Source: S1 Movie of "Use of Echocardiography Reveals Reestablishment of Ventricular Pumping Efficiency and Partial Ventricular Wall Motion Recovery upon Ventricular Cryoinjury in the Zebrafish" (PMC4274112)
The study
The authors set up 2D echocardiography in living, anaesthetised adult zebrafish to measure ventricular pumping and the motion of ventricular wall segments, before and at several times after local freezing (cryoinjury) of the ventricle or a sham operation.

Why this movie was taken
It shows an uninjured heart and illustrates the basal measurement; the same fish was filmed again after cryoinjury (S2 Movie). Greyscale ultrasound, 50 MHz probe, no fluorescent marker; the strain of this fish is not stated. Sagittal section, head to the right, ventral side up. The ventricle's outer (epicardial) edge is traced rather than its inner edge, because the wall is highly trabeculated. The caption says the border is magenta; the last frame shows a green outline with a long-axis line and cyan measurement text (the paper's figure uses red for diastole, green for systole). Acquired at 48 Hz; playback may differ and no elapsed-time clock is visible. Depth scale at right in mm.

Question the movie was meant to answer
How do the outline and size of the ventricle change over the heartbeat in an uninjured fish, and can its border be traced?

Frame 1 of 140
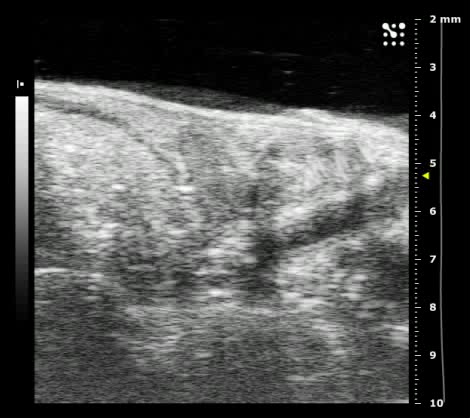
The adult zebrafish heart pumps in series: venous blood enters the atrium, which fills a single ventricle, and the ventricle ejects forward through the elastic bulbus arteriosus into the ventral aorta and gills. A thin compact layer encloses a sponge of muscular trabeculae, with blood filling the spaces between them. Blood cells can scatter high-frequency ultrasound too, so muscle and blood probably blur together here and the inner wall is a poor border. The epicardium is the more practical edge to trace. Here the question is how far that outline shrinks in systole and refills in diastole in an uninjured heart, before the same ventricle is frozen.

The ventricle is most likely the finely speckled, slightly darker wedge just beneath the ventral body wall, at about 4–5.5 mm. It lies between brighter abdominal tissue on the tail side (probably liver) and a striped, probably muscular mass toward the head. A labelled movie of another fish in this study has the same layout, with the ventricle ventral, the atrium deep to it and the bulbus headward. Darker tissue deep and headward of the wedge is therefore probably atrium and outflow. The dark oblique cleft at 6–7 mm and the coarse mass below it lie deeper than the heart should. One still frame cannot show whether the ventricle is filling or ejecting.

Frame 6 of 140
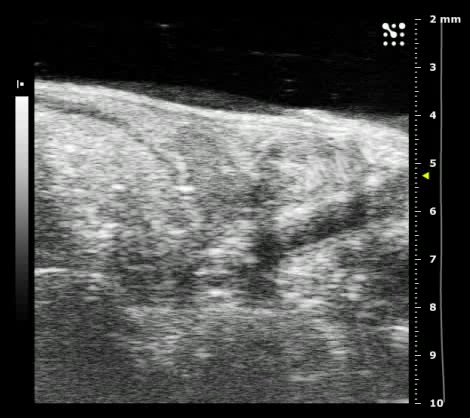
The ventricle is active although its outline barely moves: the fine echo pattern inside the wedge beneath the ventral body wall is replaced from frame to frame, some thirty times more strongly than in the still abdominal tissue beside it. Blood streaming through the trabecular spaces would do this, and so would muscle fibres sliding through the slice. The same churning continues into the darker tissue deep to the base, probably the atrium, and along a narrow tongue toward the head, where the outflow tract should lie. Churning in that tongue would fit blood leaving the ventricle, but no border moves far enough in six frames to settle the phase.

The striped tissue headward of the heart slides slightly toward the head, by 0.01–0.02 mm, and this probably sharpens the edge of the deep cleft. It is a displacement of whole tissue rather than a change in chamber size. If these are consecutive frames at 48 Hz the interval is only about 0.1 s, a fraction of a typical beat.

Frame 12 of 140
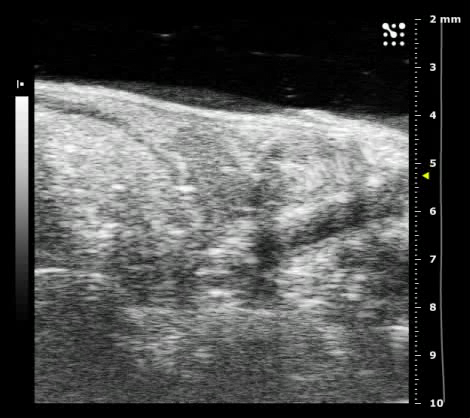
The ventricle keeps churning inside an almost unchanged outline. Its internal echoes are still replaced from frame to frame at about the earlier rate, so blood or trabecular muscle is still moving, but its tail-side wall shifts by only a few micrometres. The narrow tongue leading headward from the base churns less than before. If that tongue is the outflow tract, flow through it may be declining, as late in an ejection; the change is modest and the phase remains a guess.

The tissue headward of the heart continues to slide toward the head, more slowly, and nearly comes to rest. The ventricle's tail-side border hardly moves meanwhile, so this looks like passive or non-cardiac movement rather than a wall stroke.

At 48 Hz about 0.23 s would have passed, nearly half a beat at two per second. A heart with this much internal movement is not simply resting, so the still outline means that the wall moves little or slowly here.

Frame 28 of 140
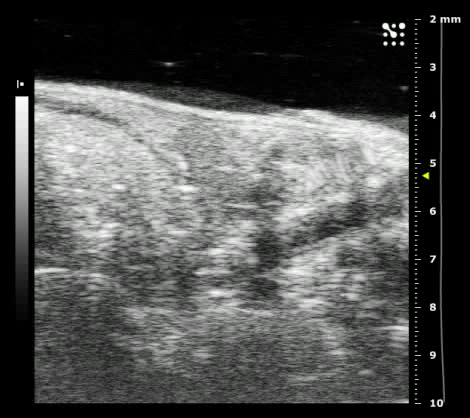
The ventricle is quietening. The replacement of echoes inside it falls by nearly half over these frames, so blood or fibres are moving less, while the abdominal tissue beside it stays almost perfectly still and rules out a change in the recording. Its tail-side wall creeps toward the interior, by less than 0.01 mm, steadily in one direction. A ventricle finishing its ejection would look like this: outflow slows, the wall makes its last small inward movement, and little blood is left moving between the trabeculae. A filling chamber should instead move that wall outward.

The headward tissue has come to rest, which leaves the deep cleft and the pocket beside it better defined; neither reports pumping.

Timing now matters. At 48 Hz, 0.56 s would have passed since the first frame, enough for a whole beat at two per second, yet this looks like only part of one. Either the heart is slow under anaesthesia or the movie is played more slowly than life.

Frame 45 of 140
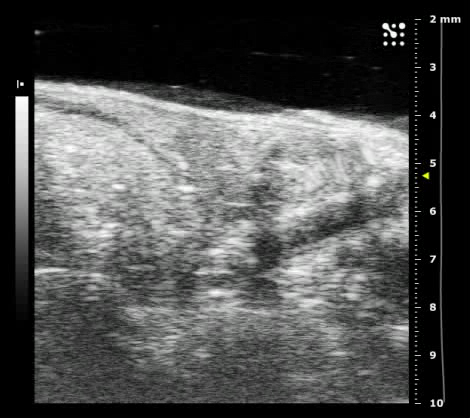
The ventricle reaches a quiet, contracted-looking state, probably end-systole. Between about frames 32 and 44 its internal echoes are the steadiest so far, changing at about a third of the rate seen at the start, and its tail-side wall stops moving. A bright echo sits at the headward corner of the base, close to the chamber, and the wedge there is narrow. With the trabeculae shortened and the spaces between them squeezed, little blood would be left moving. A pause in full relaxation could also be still, but the small inward creep just before it favours contraction.

The darker tissue deep to the base continues to churn, so blood is probably still moving in the atrium.

In the last few frames the tissue headward of the heart begins to slide toward the tail. The ventricle's tail-side border does not follow, so this movement may not be cardiac. At 48 Hz, 0.9 s would have passed without a complete beat, so slowed playback or a slow heart becomes more likely.

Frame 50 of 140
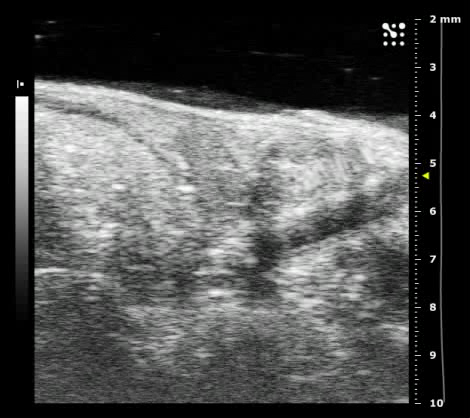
Blood or muscle begins to move again inside the ventricle. Within these five frames the replacement of its internal echoes roughly doubles, ending the quiet stretch, while the wall has hardly shifted: the tail-side border moves by only a micrometre or so and the bright echo at the headward corner of the base stays close to the chamber. Internal motion returning before the border expands would fit the end of contraction and the first inflow through the atrioventricular opening, though the start of another contraction is not excluded yet. The tissue deep to the base, probably atrium, churns faster as well.

The headward tissue continues to slide tailward, by about 0.02–0.03 mm, taking the dark band beside it along. Cardiac pull could do this, but the mouth and throat muscles that pump water over the gills are another possible source, since the ventricular border next to the abdomen is not moving with them.

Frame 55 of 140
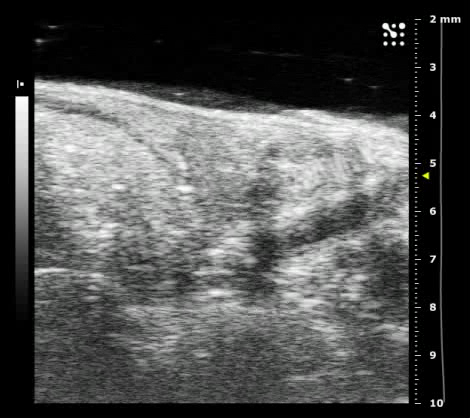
The ventricle starts to fill. Its base begins to move away from the apex, the bright echo at the headward corner of the base drops deeper by some hundredths of a millimetre, and the tail-side wall edges outward. The echoes inside the chamber are now replaced about as fast as at the start of the movie, as expected when blood enters the trabecular spaces. In other adult zebrafish most filling comes from atrial contraction, with an early passive wave only about a fifth as fast (PMC4390243). Atrial contraction is therefore a likely driver here, though no atrial wall can be followed to show it.

The headward tissue is still moving tailward, opposite to what a swelling ventricle would do by pushing it. The ventricle is expanding toward tissue that is approaching it, which suggests that the two movements have different causes.

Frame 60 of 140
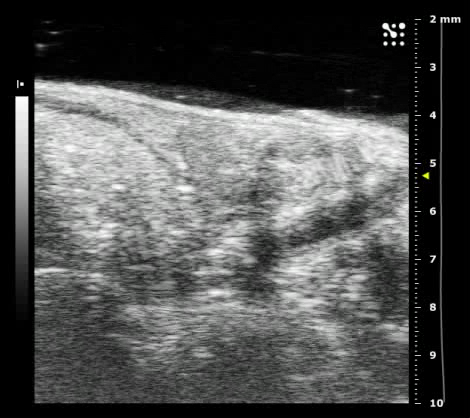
The ventricle is filling visibly. Its base moves deeper, away from the apex, by roughly 0.05–0.1 mm, and the bright echo at the headward corner of the base goes with it, so a tissue landmark marks the enlargement. The tail-side wall moves outward by several micrometres. The apex stays beneath the body wall, so the chamber grows mainly at its base. Relaxed trabecular muscle would allow this, and the rapid replacement of echoes inside the chamber fits blood entering the spaces between trabeculae.

The headward tissue nears the tailward limit of its slide, about 0.08 mm from its resting place. The dark band beside the deep coarse mass narrows and turns more upright as part of this shift, so the change there need not be blood leaving or entering a chamber. Speckle is replaced too quickly to follow single points of the muscle, and the enlargement rests on the borders and the bright corner echo.

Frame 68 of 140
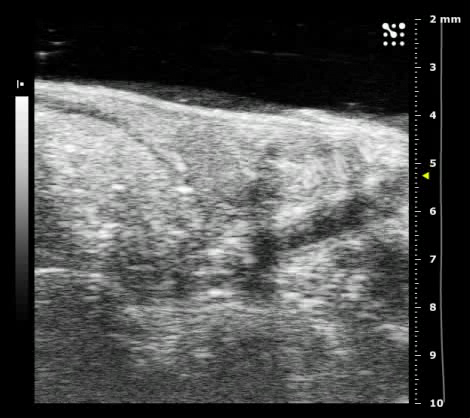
The ventricle fills further and widens toward the head. Its finely speckled interior spreads into the headward corner of the base by roughly 0.2 mm, pushing the bright corner echo headward and deep, while the tail-side wall moves outward another hundredth of a millimetre. Both sides move apart and the base stays deep, so this is an increase in size and not a displacement of the whole heart. Blood is probably being driven in by the atrium; the chamber muscle must be relaxed enough to yield.

The headward tissue passes its tailward limit and starts back toward the head. That return widens the dark region beside the deep mass again, so its narrowing and spreading are explained by tissue sliding rather than by a blood space emptying and refilling. The ventricle's headward margin is harder to place here because this neighbouring tissue moves at the same time, whereas the tail-side wall, beside nearly still abdomen, gives cleaner evidence of filling.

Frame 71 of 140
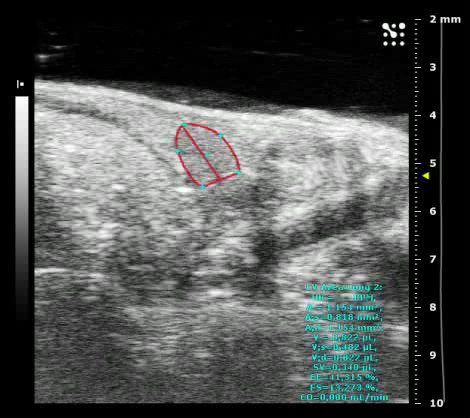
The ventricle is near its fullest, with relaxed muscle and blood-filled trabecular spaces: the tracing that now appears has an area of 1.154 mm², matching the listed diastolic value. The tissue agrees. Since the last note the tail-side wall has moved outward again, to about 0.03 mm beyond its position in the quiet, contracted stretch. The bright echo at the headward corner of the base now lies just outside the outline.

The rounded apex points ventrally and tailward. The flat base faces deeper and headward, where the atrium and bulbus should connect.

The listed systolic area is 0.818 mm², and estimated volume falls from 0.822 to 0.482 µL: a stroke of 0.340 µL, or about 41%, with roughly 13% fractional shortening. Because the epicardial outline includes nearly incompressible muscle, the true blood-space fraction is probably higher. Zero cardiac output merely reflects the missing heart rate.

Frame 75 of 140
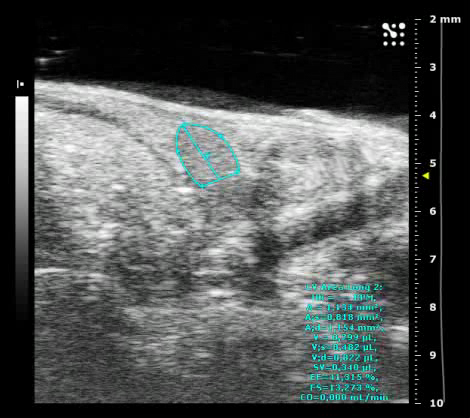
The ventricle stays full while its outline starts to shrink. Traced area drops steadily from 1.154 to 1.134 mm² and estimated volume from 0.822 to 0.799 µL, about 7% of the listed stroke, but the tail-side wall is still at its furthest outward position and the headward margin has not come in. Echoes inside the chamber keep being replaced quickly. They also change faster than before in the narrow tongue running headward from the base, probably the outflow tract, so the first blood may be starting to leave.

A 2% fall in area means only about 10 µm across a chamber roughly 1 mm wide, so a slight contraction could be missed. The border's change of appearance right after the diastolic trace suggests that the software is interpolating toward a later systolic trace. The small, nearly even steps would then give the direction of emptying without following the wall. The headward tissue meanwhile finishes sliding back toward the head.

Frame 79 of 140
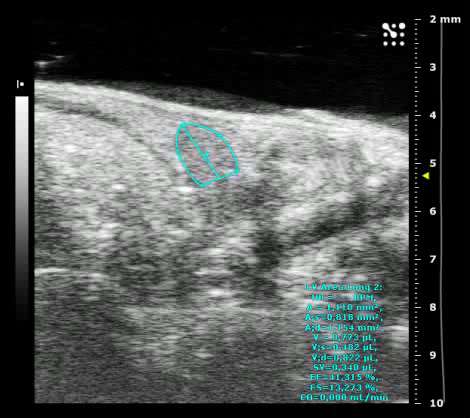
The ventricle begins to contract. Its tail-side wall starts back toward the interior, by a few micrometres, and the headward margin begins to come in at the base. Echoes continue to change quickly in the outflow direction, as expected if shortening muscle around the trabecular spaces is pushing blood toward the bulbus.

The outline meanwhile goes on shrinking at its even pace, with about 14% of the listed stroke now gone: area falls from 1.134 to about 1.110 mm² and estimated volume from 0.799 to 0.773 µL. If the usual area-length formula applies, the chamber is about 1–2% shorter and slightly more than 2% narrower than at diastole.

At this average pace, reaching the systolic value would take about 50 frames, over a second in real time at 48 Hz. That is longer than a whole beat at the typical rate, so it favours slowed playback or a faster true frame rate over a truly sluggish ejection, although interpolation between traces prevents a contraction speed from being read.

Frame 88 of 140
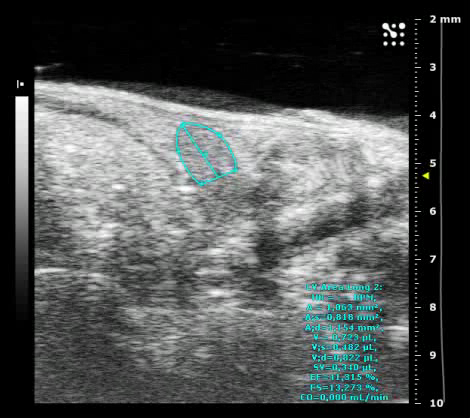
The ventricle contracts visibly at its base. The bright tissue at the headward corner, pushed outward when the chamber was full, returns toward the interior by roughly 0.1–0.2 mm and brightens the strip beside the outline. The tail-side wall continues inward more slowly. The neighbouring headward tissue is by now nearly at rest, so this movement belongs to the heart. Muscle shortening there would close the trabecular spaces and push blood toward the bulbus.

The outline lags behind that corner. It continues to empty evenly, with about 29% of the listed stroke now gone: area falls from about 1.110 to 1.063 mm² and estimated volume from 0.773 to 0.723 µL. If the software uses the usual area-length formula, since diastole the chamber has shortened by roughly 3–4% and narrowed by 4–5%.

The outline's constant pace beside a base corner that moves in within about ten frames is what interpolation between two traces would give. The tissue, rather than the moving line, shows that this part of the wall moves early and fast.

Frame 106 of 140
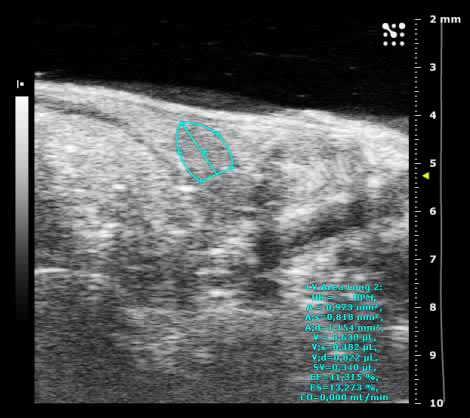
The ventricle goes on emptying, more gently at its base. The headward corner holds the position it reached earlier, while the tail-side wall keeps moving inward by about a hundredth of a millimetre and is now about two-thirds of the way back from its fullest position. Internal echoes are replaced more slowly than before, as expected when less blood is left to move, and the probable outflow tongue is still active. Contraction is therefore uneven: the base corner came in first, and the tail-side wall follows over a longer time.

The outline passes its midpoint, with about 56% of the listed stroke gone: area falls from 1.063 to 0.973 mm² and estimated volume from 0.723 to 0.630 µL. By the area-length formula the chamber is about 7% shorter and 9% narrower than at diastole. Its steps are almost perfectly even, about 0.005 mm² per frame, through the stretch where a ventricle normally ejects fastest. That strengthens the case for interpolation, so these intermediate volumes should not be read as measurements.

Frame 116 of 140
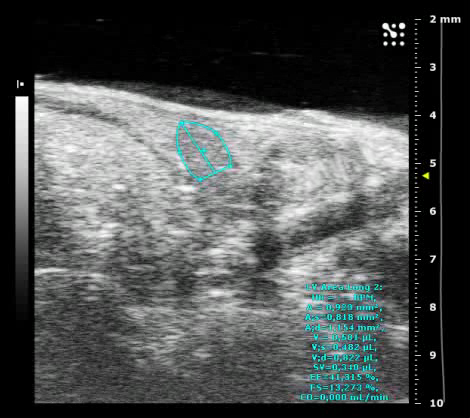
The ventricle nearly completes its contraction. The tail-side wall makes the last of its inward movement and is more than nine-tenths of the way back from its fullest position. The echoes inside the chamber still change, but less than when it was full. Shortening muscle has by now closed much of the trabecular space, and the remaining flow toward the bulbus should be small.

The outline is behind this, with about 71% of the listed stroke gone: area falls from 0.973 to about 0.923 mm² and estimated volume from 0.630 to 0.581 µL. By the area-length formula it is roughly 9–10% shorter and 12% narrower than at diastole, still losing about 0.005 mm² per frame, with none of the slowing seen in the wall itself.

Near the end, the headward tissue begins a second slide toward the tail, about 70 frames after the first began. The first began with the ventricle already quiet and contracted; this one starts while it is still finishing its stroke. The two movements therefore probably run on separate rhythms, and gill ventilation is one possible source.

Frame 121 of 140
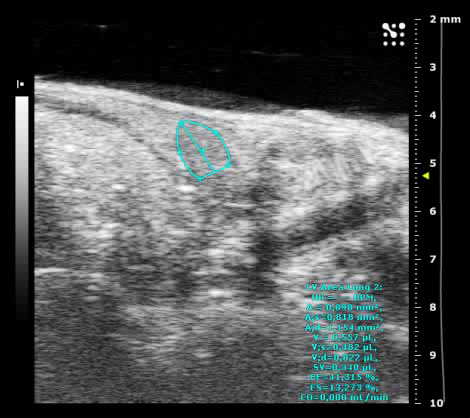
The ventricle has stopped moving inward. Its tail-side wall is at the position it held in the earlier quiet stretch, and the replacement of echoes inside the chamber is falling quickly. Little blood is probably still moving between the shortened trabeculae, so the muscle is at or very near end-systole.

The outline has not caught up: about 78% of the listed stroke volume is gone, with area falling from 0.923 to 0.898 mm² and estimated volume from 0.581 to 0.557 µL. The area-length formula gives a chamber about 11% shorter and 13% narrower than at diastole, so the listed 13% fractional shortening is probably close to the final long-axis shortening. The pace is still about 0.005 mm² per frame although the wall is now still, again pointing to interpolation.

The headward tissue slides tailward by about 0.03 mm in these frames. The ventricular wall beside the abdomen does not move with it, so it should not be read as part of the stroke or as filling of the bulbus.

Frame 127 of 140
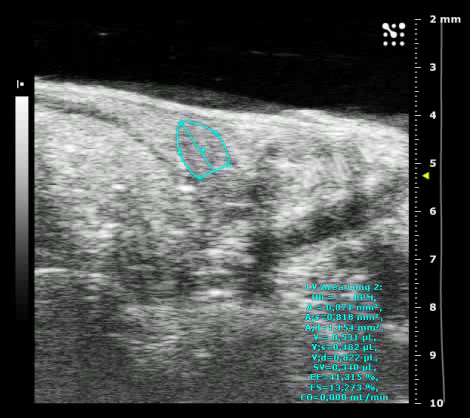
The ventricle rests in its contracted state. Its tail-side wall does not move, and the echoes inside it become nearly as steady as in the earlier quiet stretch, as expected once shortened trabeculae have squeezed out most of the ejected blood. Much of the volume still inside the outline would be muscle.

The outline nevertheless continues to shrink, with about 85% of the listed stroke volume gone: area is down from 0.898 to about 0.87 mm² and estimated volume from 0.557 to about 0.53 µL. By the area-length formula it is about 12% shorter and 14% narrower than at diastole. The average pace is 0.0045 mm² per frame, marginally below the earlier 0.005, but compression blurs the intermediate numerals too much to call this end-systolic slowing. A line that keeps shrinking around a still wall is best explained by interpolation.

The headward tissue continues its tailward slide, by nearly another 0.03 mm, while the ventricle stays quiet. That again separates this movement from ejection.

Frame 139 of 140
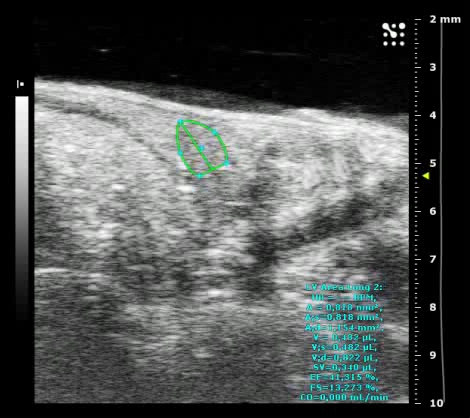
The ventricle is at end-systole, and the marked systolic trace falls within a true quiet phase: the tail-side wall remains still and the echoes inside the chamber are the steadiest of the whole movie. Contracted trabecular and compact muscle has squeezed out the measured stroke, and filling has not visibly restarted.

Traced area falls from about 0.87 to 0.818 mm² and volume from about 0.53 to 0.482 µL, both now equal to the listed systolic values. Since diastole the outline has lost 29% of its area. The area-length formula makes the chamber about 14% shorter, near the listed 13% fractional shortening, and 17% narrower.

Area mostly falls about 0.005 mm² per frame right up to this trace, although the wall stopped moving some 20 frames ago. The line between the two traces is therefore almost certainly interpolated, while its two ends match a full and a contracted heart. The listed 41% ejection fraction depends only on those ends. The outlined part ends before the ventricle refills. The headward tissue reaches its tailward limit, about 0.08 mm from rest.

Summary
The zebrafish ventricle lies just under the ventral body wall, apex ventral and tailward, with the probable atrium deep to its base and a probable outflow tract headward. It goes through more than one cycle, readable from its walls and from how fast its internal echoes are replaced. It quietens from frame 1 into a contracted pause (about frames 32–44), fills between about 48 and 71, and is fullest near 71–76. It then contracts until about 118 and rests contracted to the end. Similar states recur after about 90 frames.

The outline appears only at frame 71 (end-diastole) and reaches end-systole at 139. Traced area falls from 1.154 to 0.818 mm² and estimated volume from 0.822 to 0.482 µL, an ejection fraction of 41%, with about 13% shortening. Between these frames the line shrinks by an even 0.005 mm² per frame, even after the wall has stopped, so it is almost certainly interpolated. At 48 Hz a 90-frame beat would mean about 32 per minute; anaesthetised controls elsewhere averaged 91 (PMC4390243). A slow heart, slowed playback or a higher true frame rate could explain this, so heart rate cannot be read.

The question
Largely yes for size, partly for tracing. In this uninjured fish the outlined ventricle becomes shorter, narrower and 29% smaller in area, mainly as the base moves toward the apex. The tissue supports the two end traces: when the chamber is full its tail-side wall lies about 0.03 mm further out and a bright echo at the headward corner of the base is pushed outward; both return in contraction. The tail-side and base-corner borders can be followed; the headward border is blurred by neighbouring tissue that also moves. Filling is visible in frames 48–71 but never outlined. One fish, traced once, cannot show how repeatable the border is.

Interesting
1. The wall does not contract evenly. The headward corner of the base comes in by roughly frame 88, whereas the tail-side wall takes until about 118. Regional timing, tethering or a slight shift of plane could explain this. Confidence: moderate for the order, low for the cause. Test: speckle tracking on the original ultrasound data, with ECG.

2. Tissue headward of the heart slides tailward and back by about 0.08 mm every 70 frames or so, against about 90 for the ventricle. In a labelled sham fish of the same study the two rhythms also differ. The darkening and narrowing beside the deep mass (frames 45–68) accompanies this slide, so it need not be a chamber emptying. Gill ventilation is a guess. Confidence: high that the rhythms differ, low for the source. Test: film the gill covers during the scan.

3. Muscle inside the epicardial outline should dilute the 41% ejection fraction. If it occupied 0.24 µL, an illustrative value, the blood-space fraction would be about 58%. Confidence: high in direction, low in size. Test: measure trabecular muscle volume in cleared hearts and blood volume with a contrast agent.

